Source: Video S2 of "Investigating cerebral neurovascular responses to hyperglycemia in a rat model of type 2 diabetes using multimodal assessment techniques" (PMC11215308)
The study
The authors make adult male Sprague-Dawley rats diabetic with a high-fat diet plus streptozotocin (HFD/STZ), and compare brain electrical activity and cortical blood flow with control rats and with rats given an intraperitoneal glucose injection (IPI, acute hyperglycemia).

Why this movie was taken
It shows one HFD/STZ rat; companion movies show a control and an IPI rat. Under isoflurane, the cortex is exposed by craniotomy and lit with a 660 nm laser; 4 M KCl is applied through a hole to induce cortical spreading depression (CSD), a slowly propagating depolarization wave that alters blood flow. Single panel: a laser speckle contrast map of regional cerebral blood flow. Colour is perfusion, not a dye: dark blue low, dark red high; colour bar from 0 to above 6 ×10^4, no units printed. Recordings in the study last 40 min (2,400 s); this movie has no clock or scale bar, and its playback rate is not given.

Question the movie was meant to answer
How does cortical blood flow change over space and time after KCl in a diabetic rat?

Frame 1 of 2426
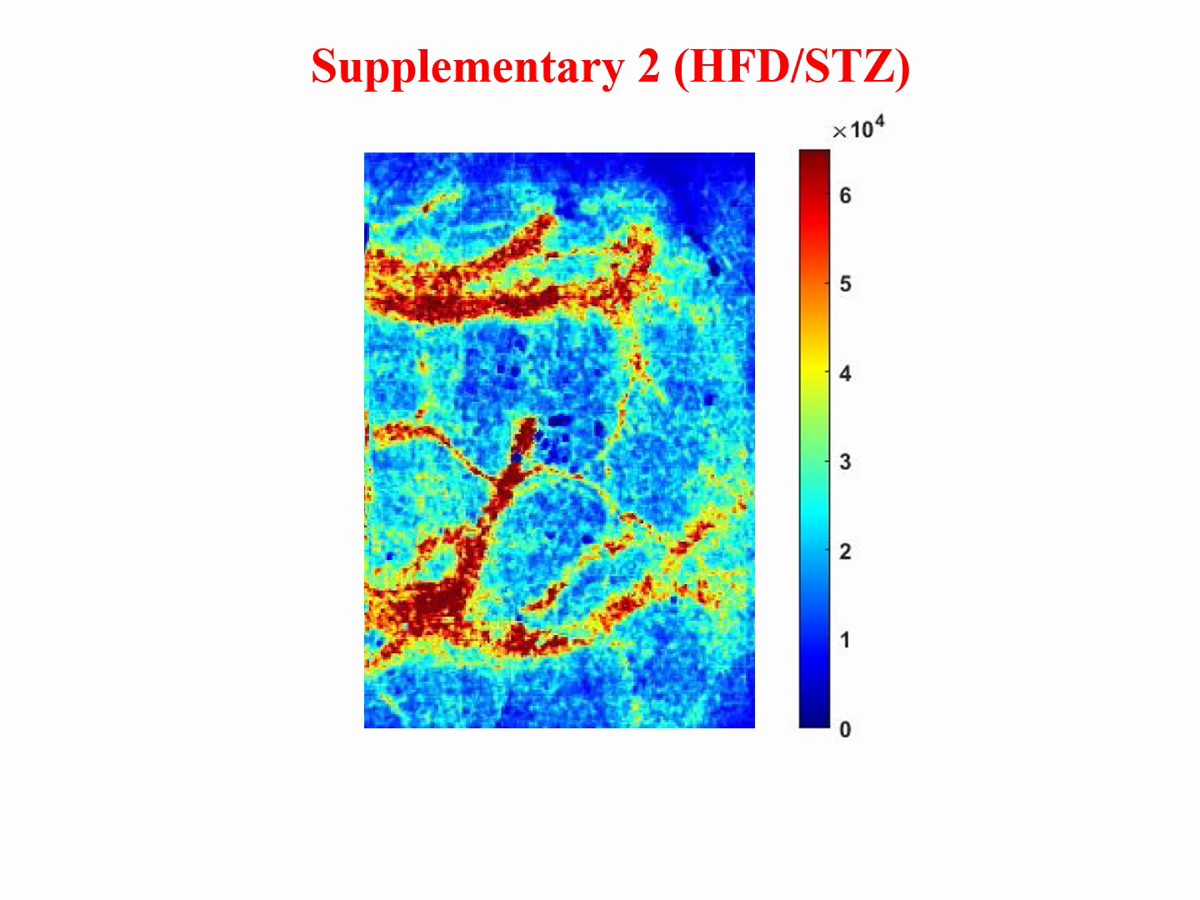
The exposed cortex of this diabetic rat is perfused by pial vessels that branch across its surface and a capillary bed within the tissue too fine to resolve. Contrast comes from moving red cells, so the trunks and their tapering branches read about 5 to above 6 ×10^4, near the top of the scale. Most parenchyma reads roughly 1.5–2.7 ×10^4, but tissue along the lateral margin is better perfused, near 3, a local baseline that later changes there must be judged against. The map cannot by itself separate arteries from veins; the wide trunks are probably veins, and some thinner, winding branches may be arterioles. Anatomical orientation is not marked, so "lateral", "upper" and "lower" only name parts of this window.

Normally, neurons, astrocytes and endothelium adjust arteriolar smooth muscle so that flow follows metabolic demand. KCl will challenge this coupling: high extracellular potassium depolarizes neurons and glia, which release more potassium and glutamate and recruit their neighbours, typically at a few millimetres per minute. In healthy rat cortex, the wave usually brings a surge of flow, sometimes after a brief dip, then oligemia lasting over 30 minutes (PMC6856663, PMC4979027). Chronic hyperglycemia may blunt or reshape this by impairing endothelial and smooth-muscle function.

For now, perfusion looks like a resting pattern, with no front of altered flow across the parenchyma. One frame cannot show whether KCl has already been applied, and isoflurane, a vasodilator, probably raises this baseline.

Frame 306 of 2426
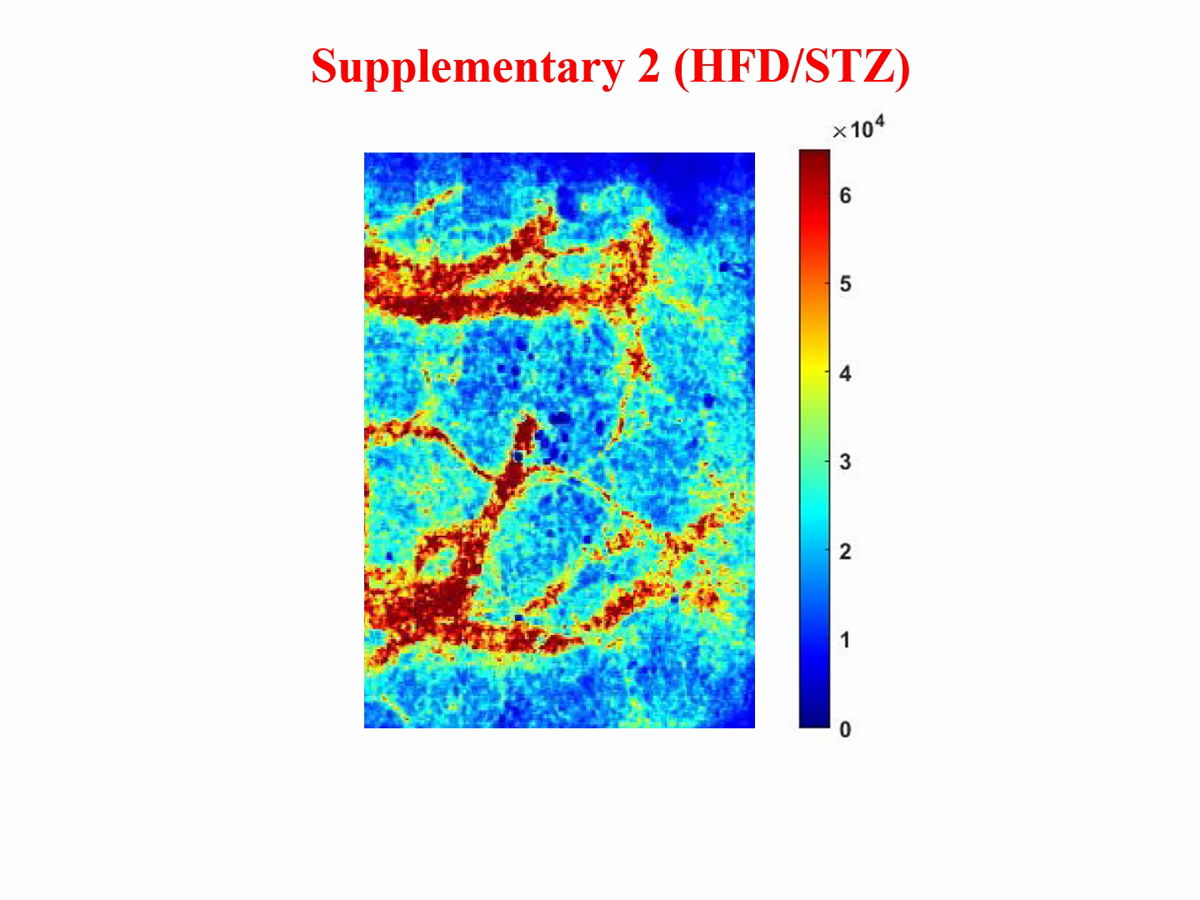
The diabetic cortex's winding pial vessel probably constricts once and reopens. It begins to fade at about frame 71, is faintest around 86–101, refills from about 111 and is continuous again by about 126, so the narrowing lasts roughly 50 frames. The loss is nearly simultaneous along its whole visible course: the stem at the margin opposite the lateral one, the stretch across the central trunk, and the far arc out to the lateral margin. Tissue at that lateral end falls by about 13% (2.9 to 2.5 ×10^4) and recovers with the vessel, while the wide trunks and the descending branch hold steady. This suggests an arteriole supplying the lateral margin, whose smooth muscle, or that of its parent artery, has narrowed.

An early spreading depolarization could cause this: high potassium is thought to depolarize arteriolar muscle directly and constrict it (PMC10454766). No travelling front is resolved, however, so spontaneous constriction, a local effect of KCl or a depolarization outside the window remains possible. Recovery brings no surge; through frame 306, parenchymal perfusion sits only some 5–8% above its starting level.

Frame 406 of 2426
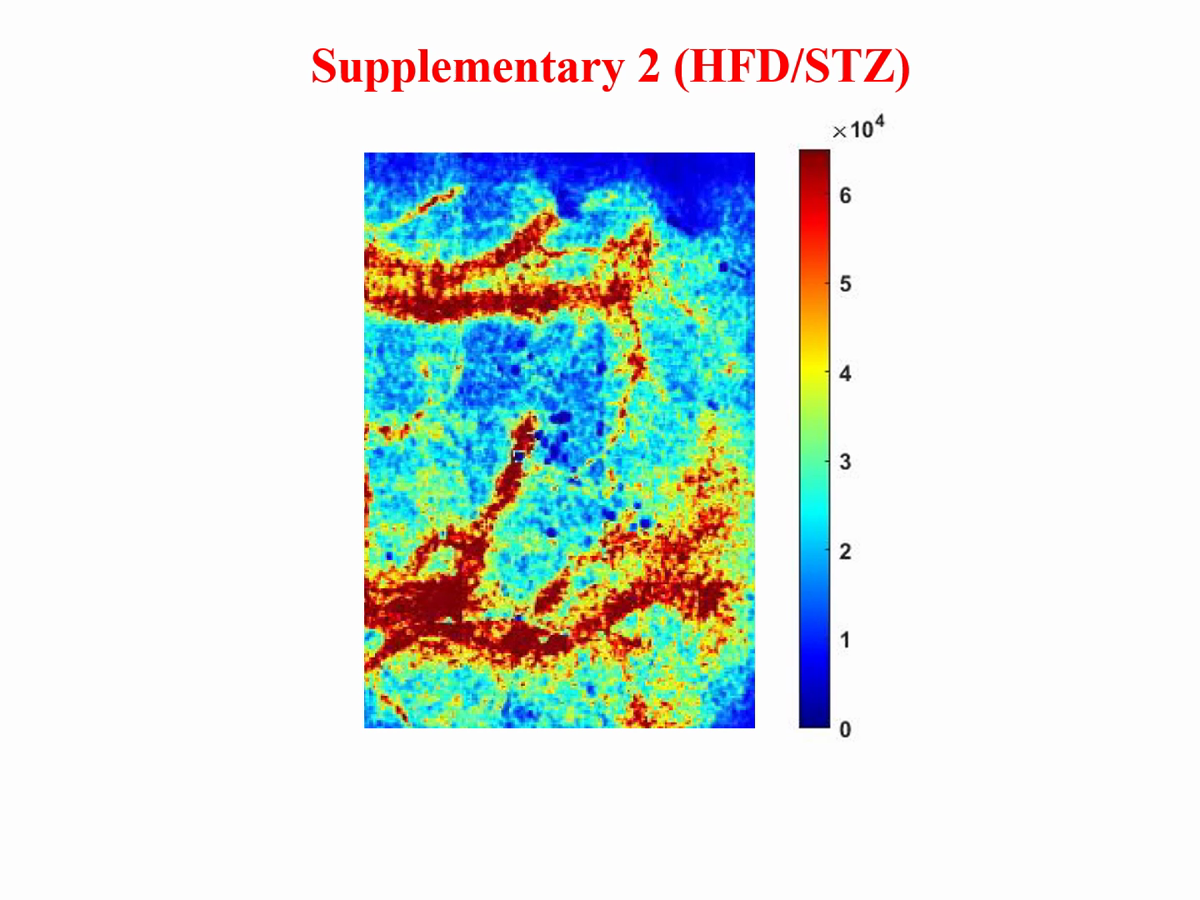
The diabetic cortex now starts a regional hyperemia, probably the blood-flow response to a spreading depolarization. Perfusion holds nearly steady until about frame 373. Between about 376 and 391 it rises around the far ends of the lower venous branches and in the tissue below them; by frame 406 much of that parenchyma reads about 3–5 ×10^4, with patches above 6. The upper cortex changes little, which argues against a global rise in blood pressure.

The winding arteriole then narrows abruptly. It is intact at frame 401 and has nearly vanished at 406, again along its whole length at once, including its stem, whose surrounding tissue the hyperemia has not reached. Tissue beside most of it is not bright enough to hide it, so its flow has probably fallen. Such a sudden, vessel-wide loss suggests narrowing of its feeding artery, or constriction conducted along its wall, more than a front crossing it point by point. Because the tissue response starts some 15–30 frames earlier, this narrowing does not trigger the hyperemia. High potassium may constrict this vessel while dilators such as prostaglandin E2, acting through EP4 receptors in rat cortex (PMC4979027), open others. A second narrowing of the same vessel makes repeated KCl-evoked waves more plausible, though no electrical recording confirms depolarization here.

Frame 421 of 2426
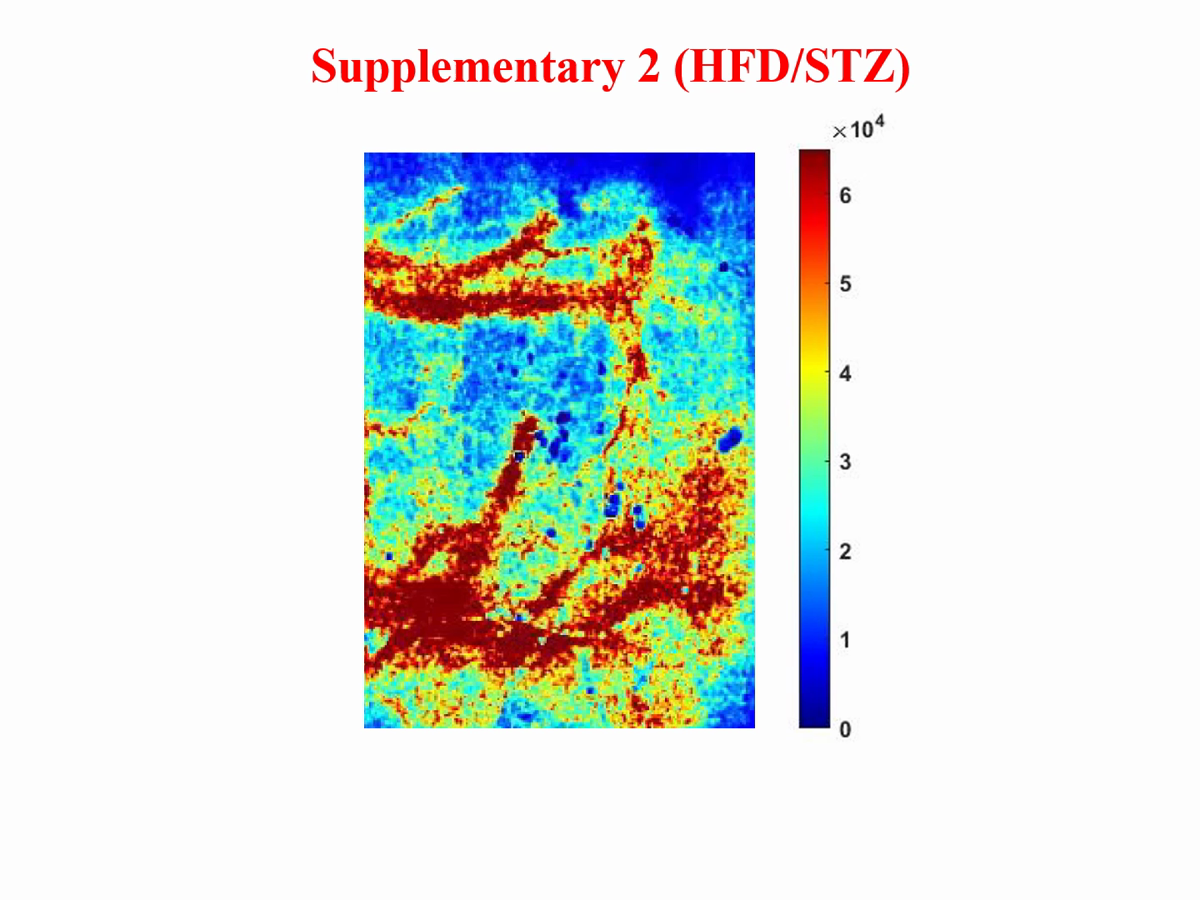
The hyperemia strengthens and recruits more of the lower cortex, so arterioles there are probably still dilating behind the presumed depolarization. Parenchyma around the lower venous branches, already raised, now reads mostly 4 to above 6 ×10^4. Tissue below the trunks and beside the lower central trunk climbs more modestly, to about 3–4. The upper cortex between the trunks stays near 1.5–2.5, and the upper edge of the response advances little. For now it intensifies and fills in more than it sweeps forward as a narrow front.

The descending branch from the upper trunk also becomes brighter and more continuous, with slightly raised flow around it. The winding arteriole remains faint where it crossed the central trunk, so constriction there probably persists. The lower trunks look wider, but neighbouring tissue saturating the scale could mimic venous distension.

If a frame is about one second, this build-up over tens of seconds suits spreading-depolarization hyperemia. The sharp-edged low-flow spots are more likely bubbles than ischemic foci.

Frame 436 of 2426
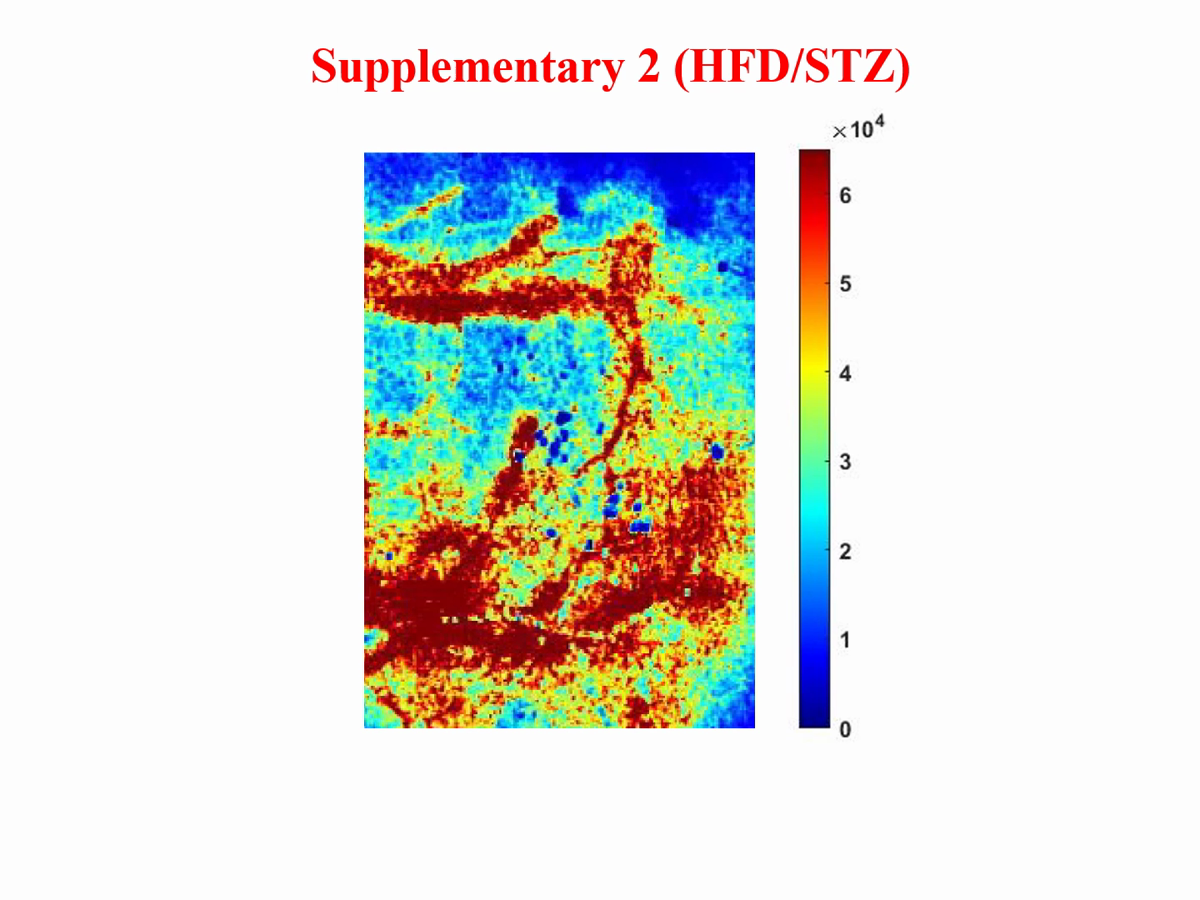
The hyperemia is still building in the lower cortex and now pushes slowly upward, probably as arterioles dilate in newly recruited tissue. Parenchyma along the lateral margin and below the trunks rises further, much of it to 4 to above 6 ×10^4. Flow also climbs beside the lower central trunk, while the cortex just below the upper trunk stays near 1.5–2.5, so the response remains regional.

The descending branch gains flow along its length, and its lower end now curves visibly toward the central trunk. It may be a dilating arteriole feeding the active tissue, or a vein carrying more of its outflow; the map cannot decide. In contrast, the base of the central trunk and the middle of the oblique lower branch lose brightness as nearby tissue rises. Local narrowing or tissue swelling could slow flow there, but lost speckle contrast is also possible.

The low-flow spot at the lateral margin shrinks, further favouring a bubble over ischemia.

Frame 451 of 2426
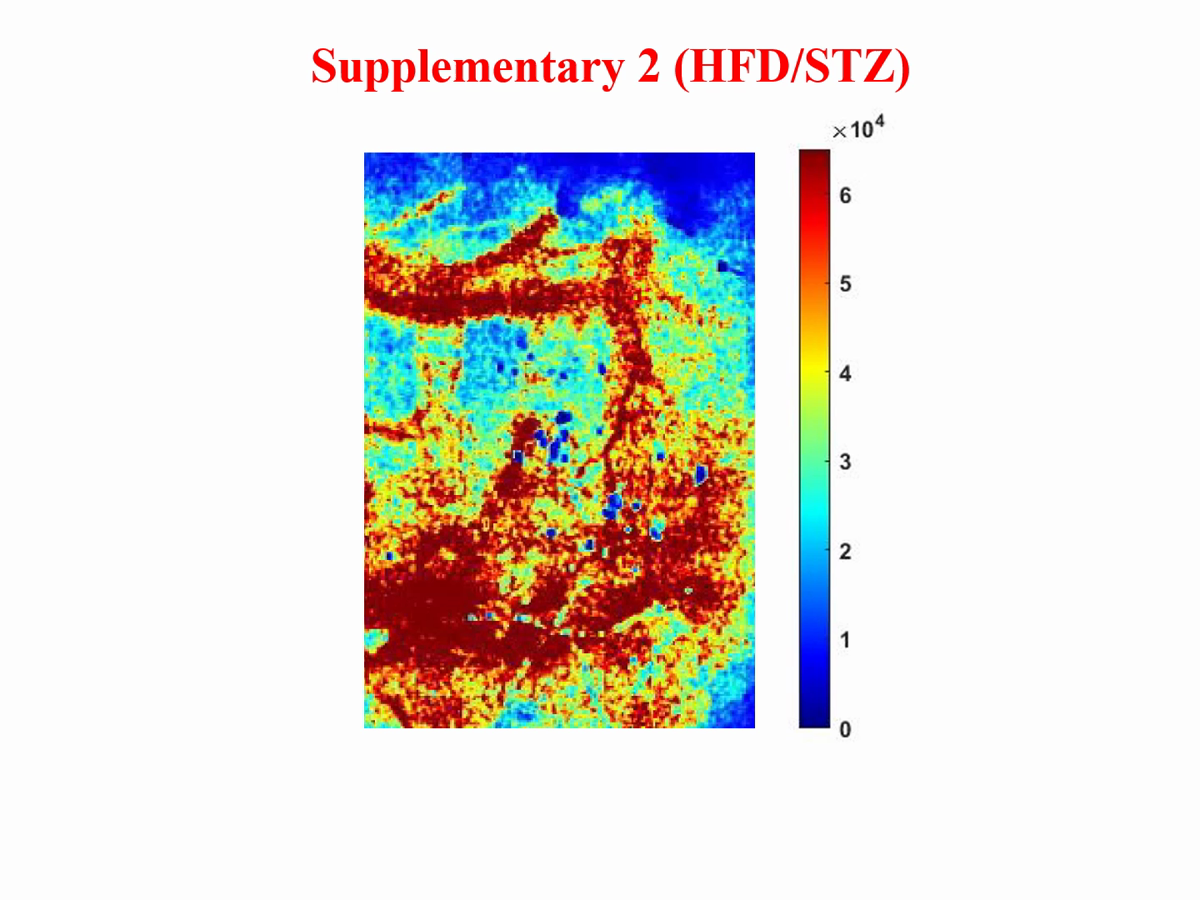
The hyperemia is now recruiting the upper cortex, probably because arterioles there have begun to dilate as the presumed spreading depolarization or its diffusible vasodilators reach them. Tissue between the upper and central trunks, previously about 1.5–2.5 ×10^4, mostly rises to 2–3, while cortex on both sides of the descending branch climbs to about 3–5. The response remains strongest below, where much of the parenchyma reads above 6. This lower-to-upper order favours propagation over a blood-pressure rise. The least responsive patch has straight, block-like edges, so processing, not a vascular territory, probably sets its outline.

The descending branch now sits in a broad sleeve of raised flow; it could be a dilating feeder or a vein draining more blood. Near its lower end it forks, so the earlier "curve" was only one limb. The winding arteriole is beginning to reopen from its stem at the opposite margin, which returns to its resting brightness as hyperemia reaches the tissue beside it, while the stretch toward the central trunk still barely stands out. Arriving dilators may be overcoming its constriction.

The lateral low-flow spot regrows and shifts; such mobility still favours a bubble.

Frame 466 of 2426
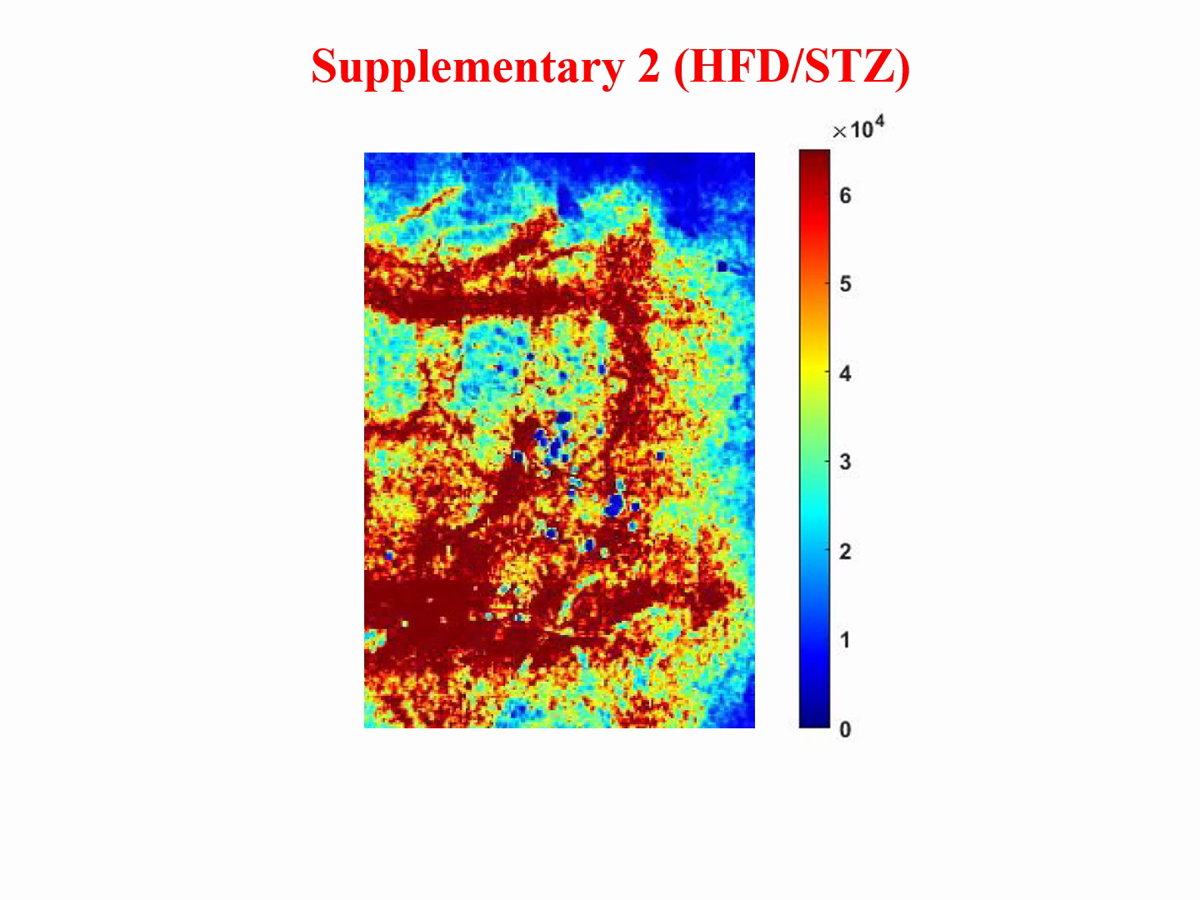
The hyperemia is now shifting across the cortex: lateral tissue loses flow as upper tissue gains it. Along the middle lateral margin, parenchyma holds near 5 ×10^4 until about frame 456, then falls to roughly 3–4 by 466. Meanwhile, cortex between the upper and central trunks climbs to about 3–4, apart from the block-edged patch. Early loss where recruitment came early would suit a travelling response, with lateral arterioles regaining tone. Yet the fall is much faster than the rise, and the nearby bubble stretches and vanishes during it, so shifting fluid over the margin may explain part or all of it.

The winding arteriole reopens. By frame 461 its stem and its link to the central trunk again stand clearly above the surrounding tissue, about 55 frames after they faded, and flow in them now exceeds its resting level. Reopening coincides with hyperemia reaching the tissue beside them, so local dilators have probably overcome the constriction; the far arc is hard to judge within bright tissue.

The descending branch broadens, consistent with greater supply or drainage. The central trunk's base brightens again and joins the lower trunk, so its earlier dimming was transient, whether from slower flow or lost contrast.

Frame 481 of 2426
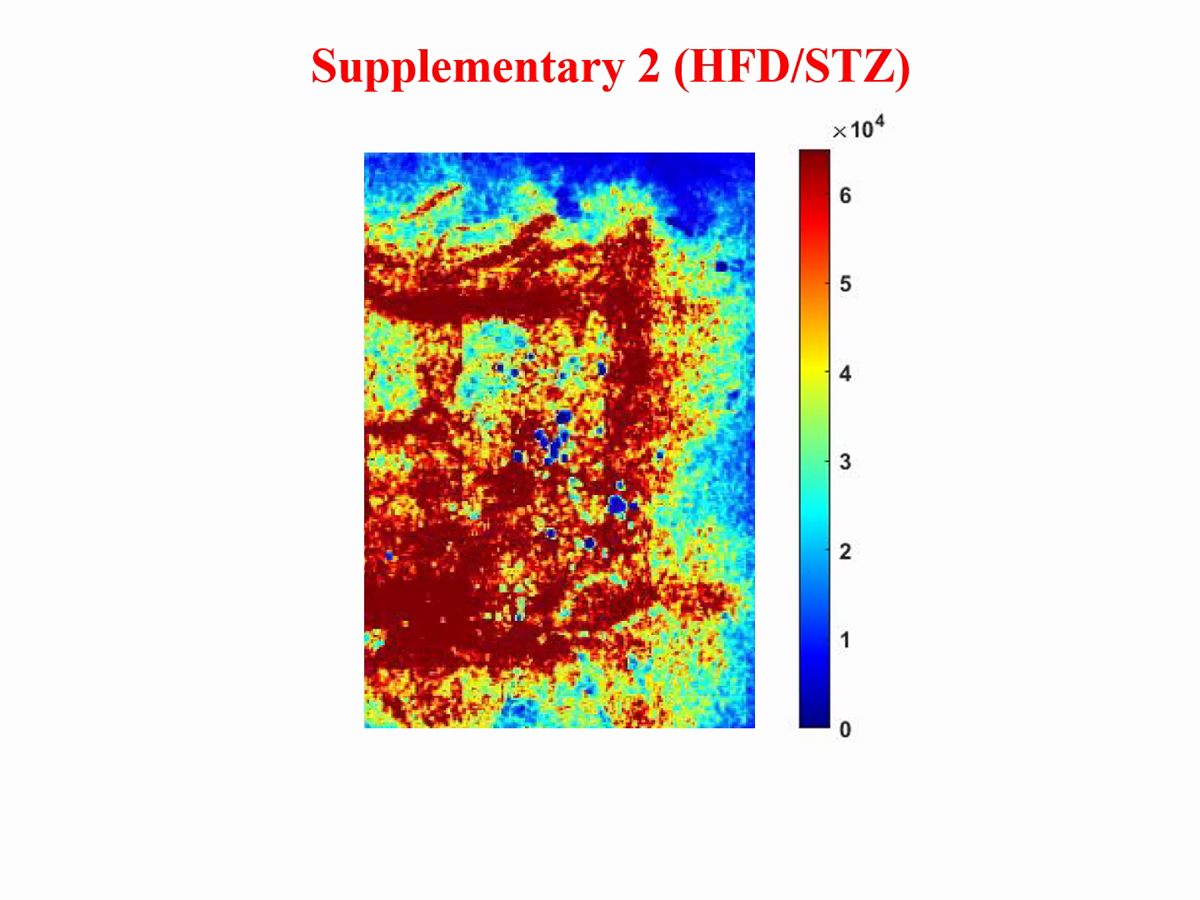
The hyperemia keeps moving through the cortex, so arterioles in the central and upper tissue are probably still dilating. Parenchyma around the central trunk now reads mostly 5 to above 6 ×10^4, hiding the trunk's outline, and much of the tissue between it and the upper trunk climbs to 4–6. Even the block-edged patch shrinks and rises to about 3. Tissue below the trunks has just passed its peak, easing to about 4.

The middle of the lateral margin falls to about 2.3, already a third below its own starting level of 3.2–3.4. If this is vascular, its arterioles have gone beyond regaining tone into constriction, an oligemia confined to the edge; fluid spreading over the margin would look the same, and the abruptness of the fall favours it. The lowest lateral corner, however, rises slightly, so the low rim noted at frame 466 was partly transient there.

The descending branch and the reopened stem of the winding arteriole strengthen further, while the outer lower branch thins and fragments at its lateral end, consistent with less blood draining from the margin or with that end being covered.

